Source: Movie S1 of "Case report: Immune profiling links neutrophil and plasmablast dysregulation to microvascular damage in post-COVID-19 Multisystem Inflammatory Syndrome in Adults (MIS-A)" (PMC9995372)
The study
The authors profile blood cells and plasma from one adult with Multisystem Inflammatory Syndrome (MIS-A) after COVID-19, compare them with healthy, convalescent and acute COVID-19 samples, and test what the plasma does to cultured human endothelium.

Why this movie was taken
It is a live view of the 3D microvessel assay. Chips contain a vessel network of human umbilical vein endothelial cells expressing GFP (green), grown with normal human fibroblasts, which have no stated label. The network is perfused with fresh frozen plasma from the acute phase (T1), diluted 1:10 in Vasculife base medium, with added Alexa 546-labelled fibrinogen (red). Leica SP8 resonant scanning confocal; perfusion is stated as 7 min. About 7 distinct images; no clock, frame interval or readable scale bar. Layout: one image panel on a white slide with printed text above and below; the three dashed white ovals were drawn by the authors. No control plasma is shown.

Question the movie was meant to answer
How is labelled fibrinogen distributed in and around the vessels during perfusion with this plasma, and does that, or the vessels, change over time?

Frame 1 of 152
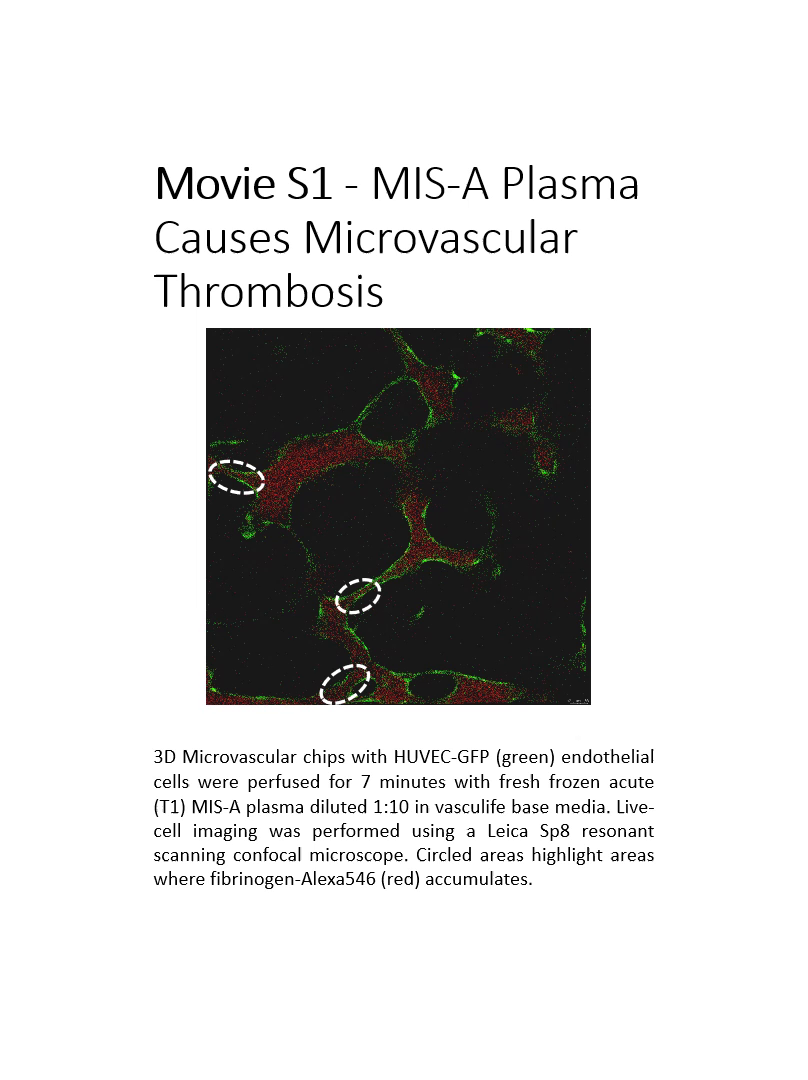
Endothelial cells have built a branching network of perfusable tubes here, and dilute patient plasma carrying labelled fibrinogen is already inside it. The GFP-expressing HUVECs form the thin wall around each lumen. The dark islands between branches are presumably matrix holding the fibroblasts, which in similar cultures help endothelial cells assemble into perfusable networks (PMC6944695).

Healthy endothelium keeps fibrinogen soluble and mostly inside: junctions slow the escape of this large protein, while thrombomodulin, heparan sulfates and tissue factor pathway inhibitor restrain thrombin. If inflammatory plasma tips that balance, thrombin could convert fibrinogen to fibrin that sticks to the wall or plugs narrow segments; leaky junctions would instead let label into the matrix. The experiment probes these outcomes, but the label marks soluble fibrinogen and fibrin alike, so persistence and local build-up matter more than presence.

Filling is uneven so far. Fibrinogen is strongest in the broad left vessel, the central junction and the lowest vessel, while the upper branches carry only about half the label of the broad vessel, so plasma may still be reaching them or they may lie partly out of the confocal plane. Almost no label lies outside the lumens, so the barrier looks intact. The circled segments contain fibrinogen, but no more intensely than the broad vessels, so this frame alone does not show clotting. Gaps in the network may be branches leaving the plane rather than blocked vessels.

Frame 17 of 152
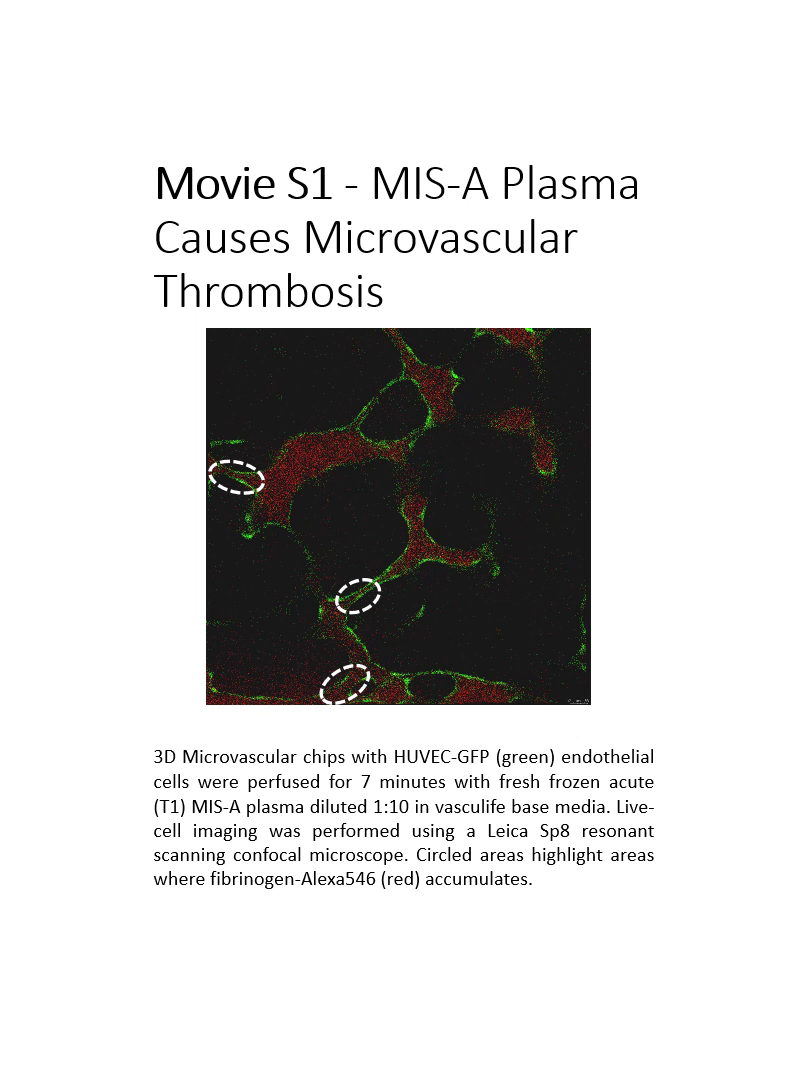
Fibrinogen is crossing the endothelium at one site. Label has entered the matrix beside the lowest vessel, to the left of the lowest circled segment, as a haze densest near that vessel and fading with distance. Next to the wall it is already more than a quarter as bright as the plasma in the broad lumen. That gradient fits plasma escaping and spreading through the gel. The barrier has failed here, although matrix around most other branches stays dark.

Fibrinogen is a large protein of about 340 kDa (PMC7961882), so a local leak on this scale probably passes through gaps between cells rather than by vesicle transport. Thrombin is one candidate opener: in HUVEC layers it raises the passage of 250 kDa dextran in a way that depends on VE-cadherin (PMC11387630). A pre-existing weak spot, perfusion pressure or a leak outside this plane would look similar. The GFP-labelled wall of the lowest vessel remains traceable, with no obvious rupture.

Meanwhile the upper branches brighten by more than half while the broad left vessel barely changes, so labelled plasma has probably only now filled them, bringing most of the network to a similar level. The circled segments are no brighter than these lumens, so clotting is still not evident.

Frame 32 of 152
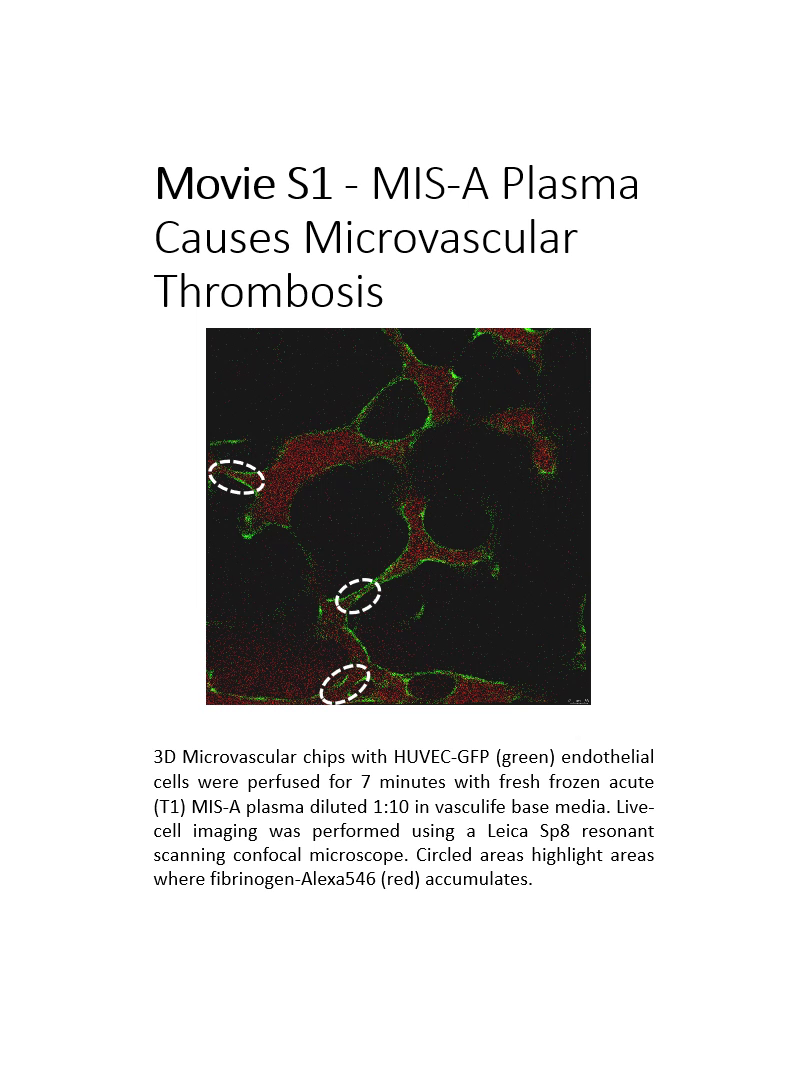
The local leak continues, and escaped fibrinogen is spreading further into the matrix. The haze beside the lowest vessel now reaches farther from it and has become denser and more even, as expected if plasma keeps entering faster than the gel disperses it. Diffusion alone could carry fibrinogen outward, but pressure-driven flow through the gap probably adds to it. Matrix around the other branches stays dark, so the endothelium has not become permeable everywhere, as a uniform response to the plasma would predict. A weak site that the plasma may or may not have worsened fits better.

Outside the vessel, fibrinogen may meet fibroblasts, which in other settings carry tissue factor and can start thrombin generation. The haze shows no strands or clumps, so most of it is probably still soluble.

The GFP-labelled walls keep their shape and the lumens stay filled. The circled segments show no convincing build-up beyond noise.

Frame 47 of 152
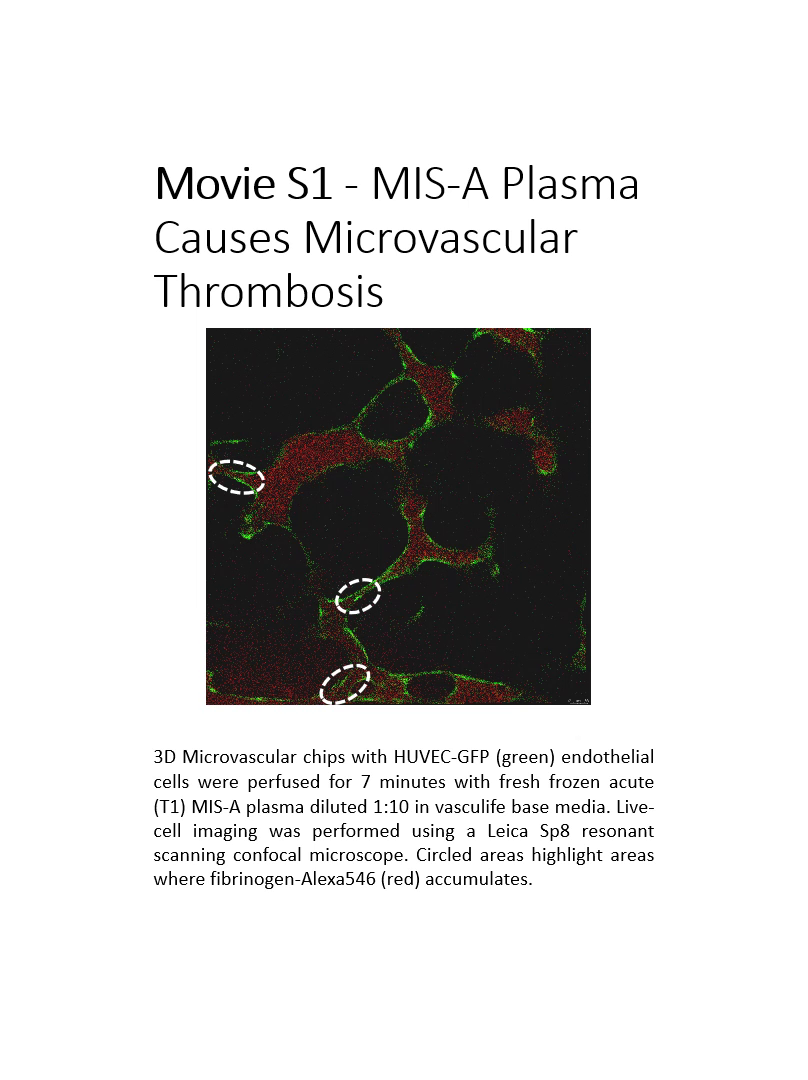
Escaped fibrinogen is now redistributing through the matrix rather than building up. Next to the lowest vessel the haze is unchanged, in its middle depth it has thinned by about a fifth, and its faint outer edge reaches slightly farther out. Taken together, the amount of label in the haze is close to that at the previous step. That pattern fits a pool of mostly mobile protein spreading down its gradient while fresh entry through the weak site has slowed; label leaving the confocal plane could also keep the total level.

A small patch of matrix just outside the wall of the lowest vessel stays brighter than the haze on either side of it. It may mark where plasma emerges, or be a first spot where fibrinogen is held in the gel; diffusion alone would not keep such a patch for long without a source.

The vessels keep their overall layout. Faint label still joins the central junction to the branch above it, so that gap is more likely a tube passing out of plane than a blockage.

Most other matrix stays dark, so barrier loss remains local. Fibrinogen in the circled segments is still no brighter than in the broad lumens, leaving fibrin deposition unproven.

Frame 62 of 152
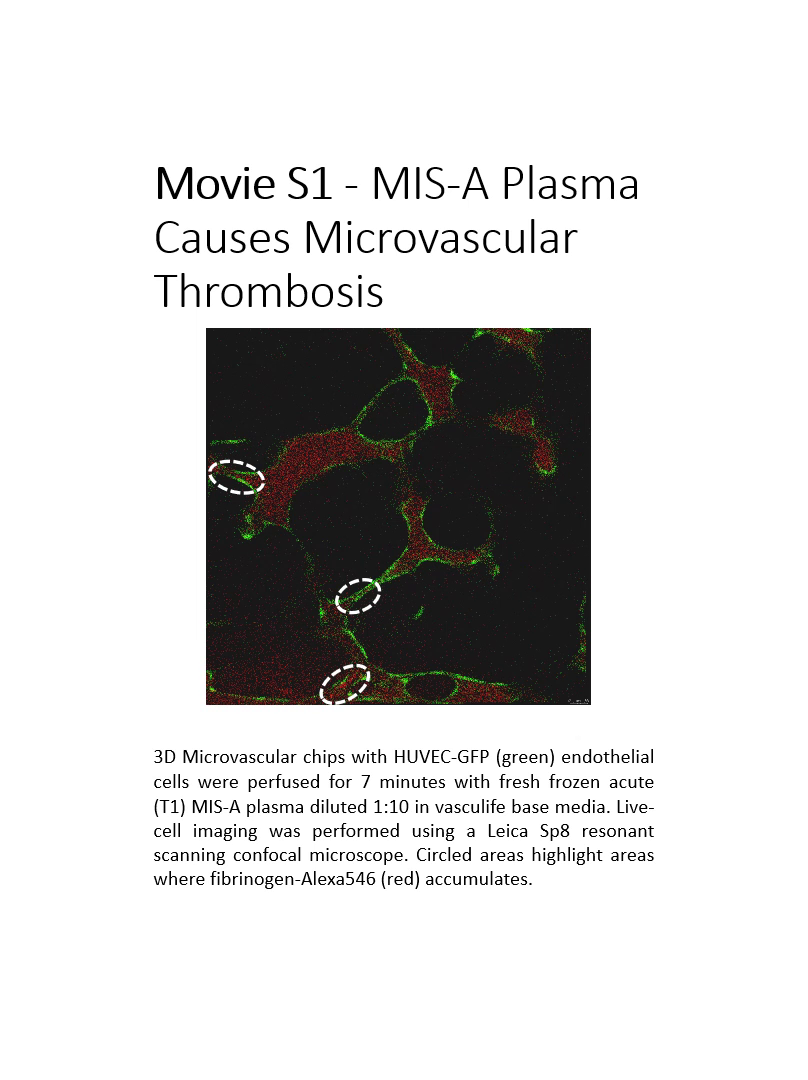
Fibrinogen begins to concentrate in the lowest circled segment, beside the leak. A short streak lying along the vessel there has become about 1.7 times as bright as the typical lumen, having matched the lumens at the previous step, while label in the lumens has not risen. Extra plasma arriving would brighten all vessels, so this points to local capture. Fibrin forming on the wall is a plausible cause: a leaky stretch can expose plasma to matrix and tissue factor. Fibrinogen sticking to exposed matrix or to the cells, without clotting, would look the same, and a small focal shift could have brought an existing deposit into view.

In the matrix, the haze keeps a similar overall amount and its outer edge creeps farther out, as expected for mostly soluble protein dispersing. The patch just outside the wall of the lowest vessel now stands out at roughly twice the brightness of the haze beside it, so some escaped fibrinogen may be held there, or plasma may still be emerging at that point.

The lumen of the middle circled segment is narrower between its GFP-labelled walls. The right end of the lowest vessel also shows a thinner lumen, so focal drift is as likely as contraction. The left and middle segments do not yet exceed neighbouring lumens.

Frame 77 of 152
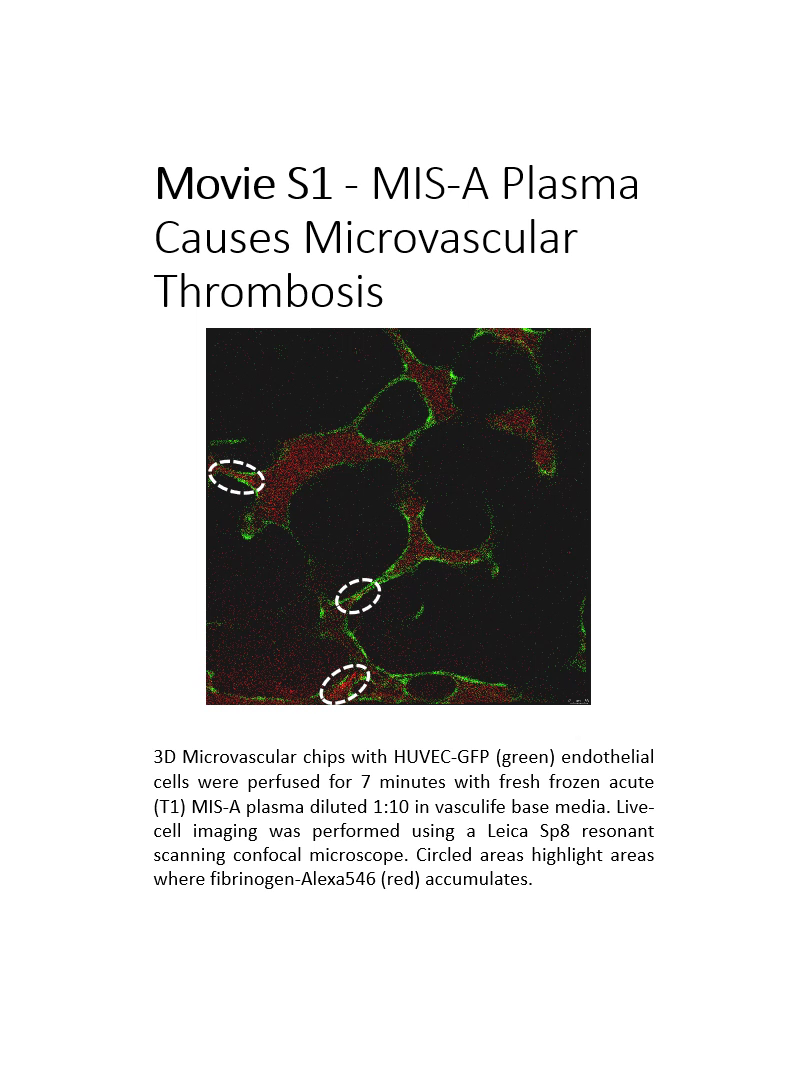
Fibrinogen capture strengthens in the lowest circled segment and is now detectable in the other two. The streak in the lowest segment is close to three times as bright as the typical lumen, and the left and middle segments each carry a fainter streak at roughly one and a half times. A change of focal depth could widen or narrow a lumen, but it would not easily make soluble label brighter than in a fully filled vessel, so local capture is the better explanation; drift could still affect when each deposit comes into view. Fibrin forming on the wall is a plausible cause, since slow flow in narrow segments would let thrombin build up. Fibrinogen binding to exposed matrix or to the cells, without clotting, would look similar.

The middle segment gains fibrinogen although its lumen has narrowed, so a fuller tube cannot explain its brightness. Spillover from GFP is unlikely, because its walls were already similarly bright before the fibrinogen signal rose.

The matrix haze persists without strands, and the brighter patch outside the wall of the lowest vessel remains. Broad lumens stay filled, so blocked flow is not shown. The upper arm of the central junction narrows and loses label, which fits continued focal drift but could also be real narrowing.

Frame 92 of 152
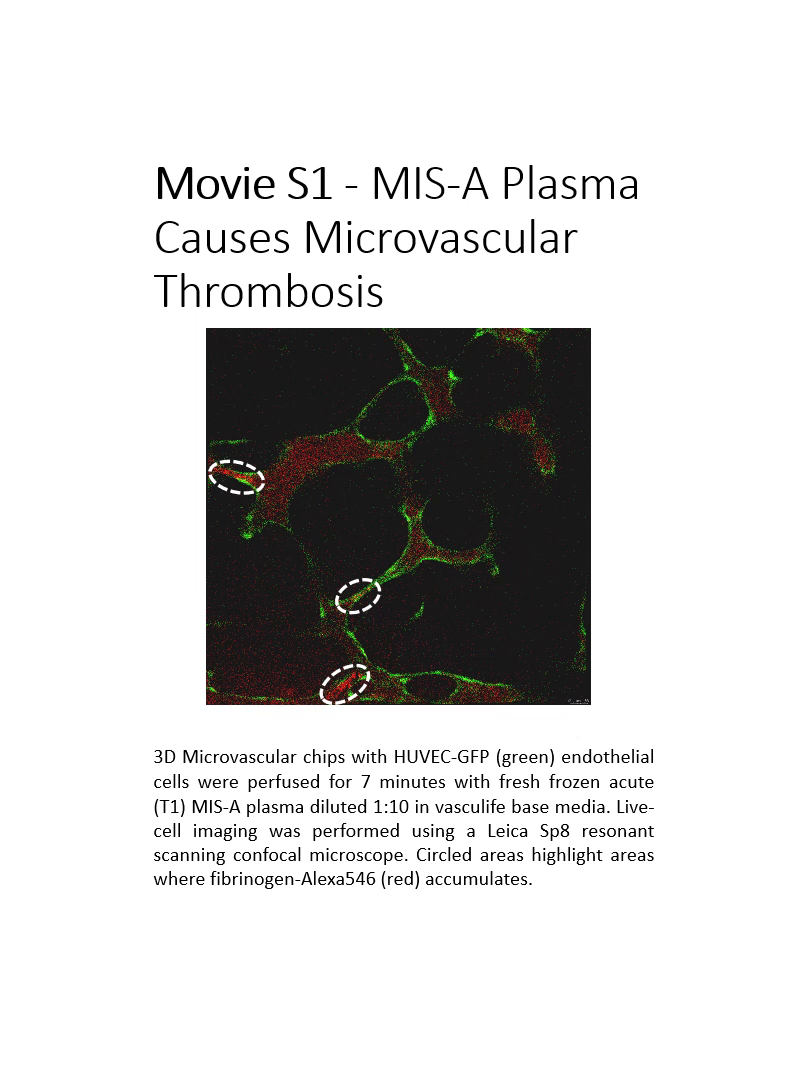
Fibrinogen is now clearly held in all three circled segments. The left segment changes most: its thin streak along the vessel jumps from under twice to about three times the brightness of a typical lumen, matching the lowest segment, whose deposit has nearly levelled off. The middle segment reaches almost twice. Label in the broad left vessel is unchanged and in several other lumens it is weaker, so more labelled plasma arriving cannot explain the gains. Fibrin forming and holding on to the wall fits best: fibrin adsorbs thrombin and keeps it active (PMC7961882), so a first deposit could promote more, and narrow segments bring plasma close to a large wall area. Binding to activated endothelium or exposed matrix, without clotting, remains possible.

The left segment has no visible haze around it, so a leak is not needed for capture, which weakens the link between deposit and weak site. In the matrix the haze is slightly thinner near its middle and holds its outer reach, while the patch outside the lowest vessel's wall persists.

The upper arm of the central junction and part of the lowest vessel show less label and more GFP in the lumen, as if the plane now cuts closer to the wall or the tubes have narrowed. Broad lumens remain filled, so blocked flow is not shown, and without control plasma neither is a patient-specific effect.

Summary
Endothelial cells line a branching tube network that should keep plasma fibrinogen inside and soluble, through junctions and surface anticoagulants. At frame 1 patient plasma fills the broad vessels, with the upper branches at about half that level until frame 17. By frame 17 the barrier fails locally: fibrinogen enters the matrix beside the lowest vessel and spreads further by frame 32. After that the haze holds a roughly steady amount, thinning in its middle depth while its outer edge creeps outward, and a small brighter patch persists just outside the wall. Most other matrix stays dark. Capture follows the leak. A streak brighter than the lumens starts in the lowest circled segment at frame 62; by frame 77 the left and middle segments exceed the lumens too; at frame 92 the left and lowest reach about three times, and the middle almost twice, the typical lumen. Fibrin forming on the wall is the likeliest cause, but binding without clotting is possible. The GFP-labelled walls show no obvious rupture. Several lumens gradually lose label and gain GFP, from focal drift or narrowing. The movie holds seven images; the one from frame 92 stays unchanged to frame 152. No clock is shown, so only frame numbers can be given.

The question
The movie answers it partly. Fibrinogen is inside the vessels at frame 1, leaks at one site from frame 17, and becomes concentrated in all three circled segments between frames 62 and 92, most strongly in the lowest and left and least in the middle. Distribution therefore does change over time, while the endothelium keeps its overall architecture. The movie does not show that the deposits are fibrin, that they block flow, or that this patient's plasma caused them: there is no fibrin-specific label, flow tracer or control plasma. Focal drift limits any claim about vessel width and about exactly when each deposit formed.

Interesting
First, the leak precedes visible capture, yet the left deposit forms without visible haze. Barrier failure and fibrinogen capture may be separate responses. Moderately sure; test with an inert dextran tracer and a thrombin inhibitor, in control and patient plasma, with z-stacks to find leaks outside this plane.

Second, the leak seems to slow after frame 32: the haze spreads outward without gaining overall, while the patch outside the wall becomes about twice as bright as the haze beside it. Fibrin could be forming in the gel and sealing the gap, or the patch may simply be where plasma still emerges. Low confidence; test by following dextran and fibrinogen together and staining the gel for fibrin.

Third, the deposits are thin streaks along narrow segments, spared in wide lumens, and the middle segment narrows as it gains label. Low shear or a high wall-to-volume ratio may favour thrombin build-up. Moderately sure of the pattern, unsure of the cause; test by varying flow and channel width, with z-stacks and staining for fibrin and tissue factor.

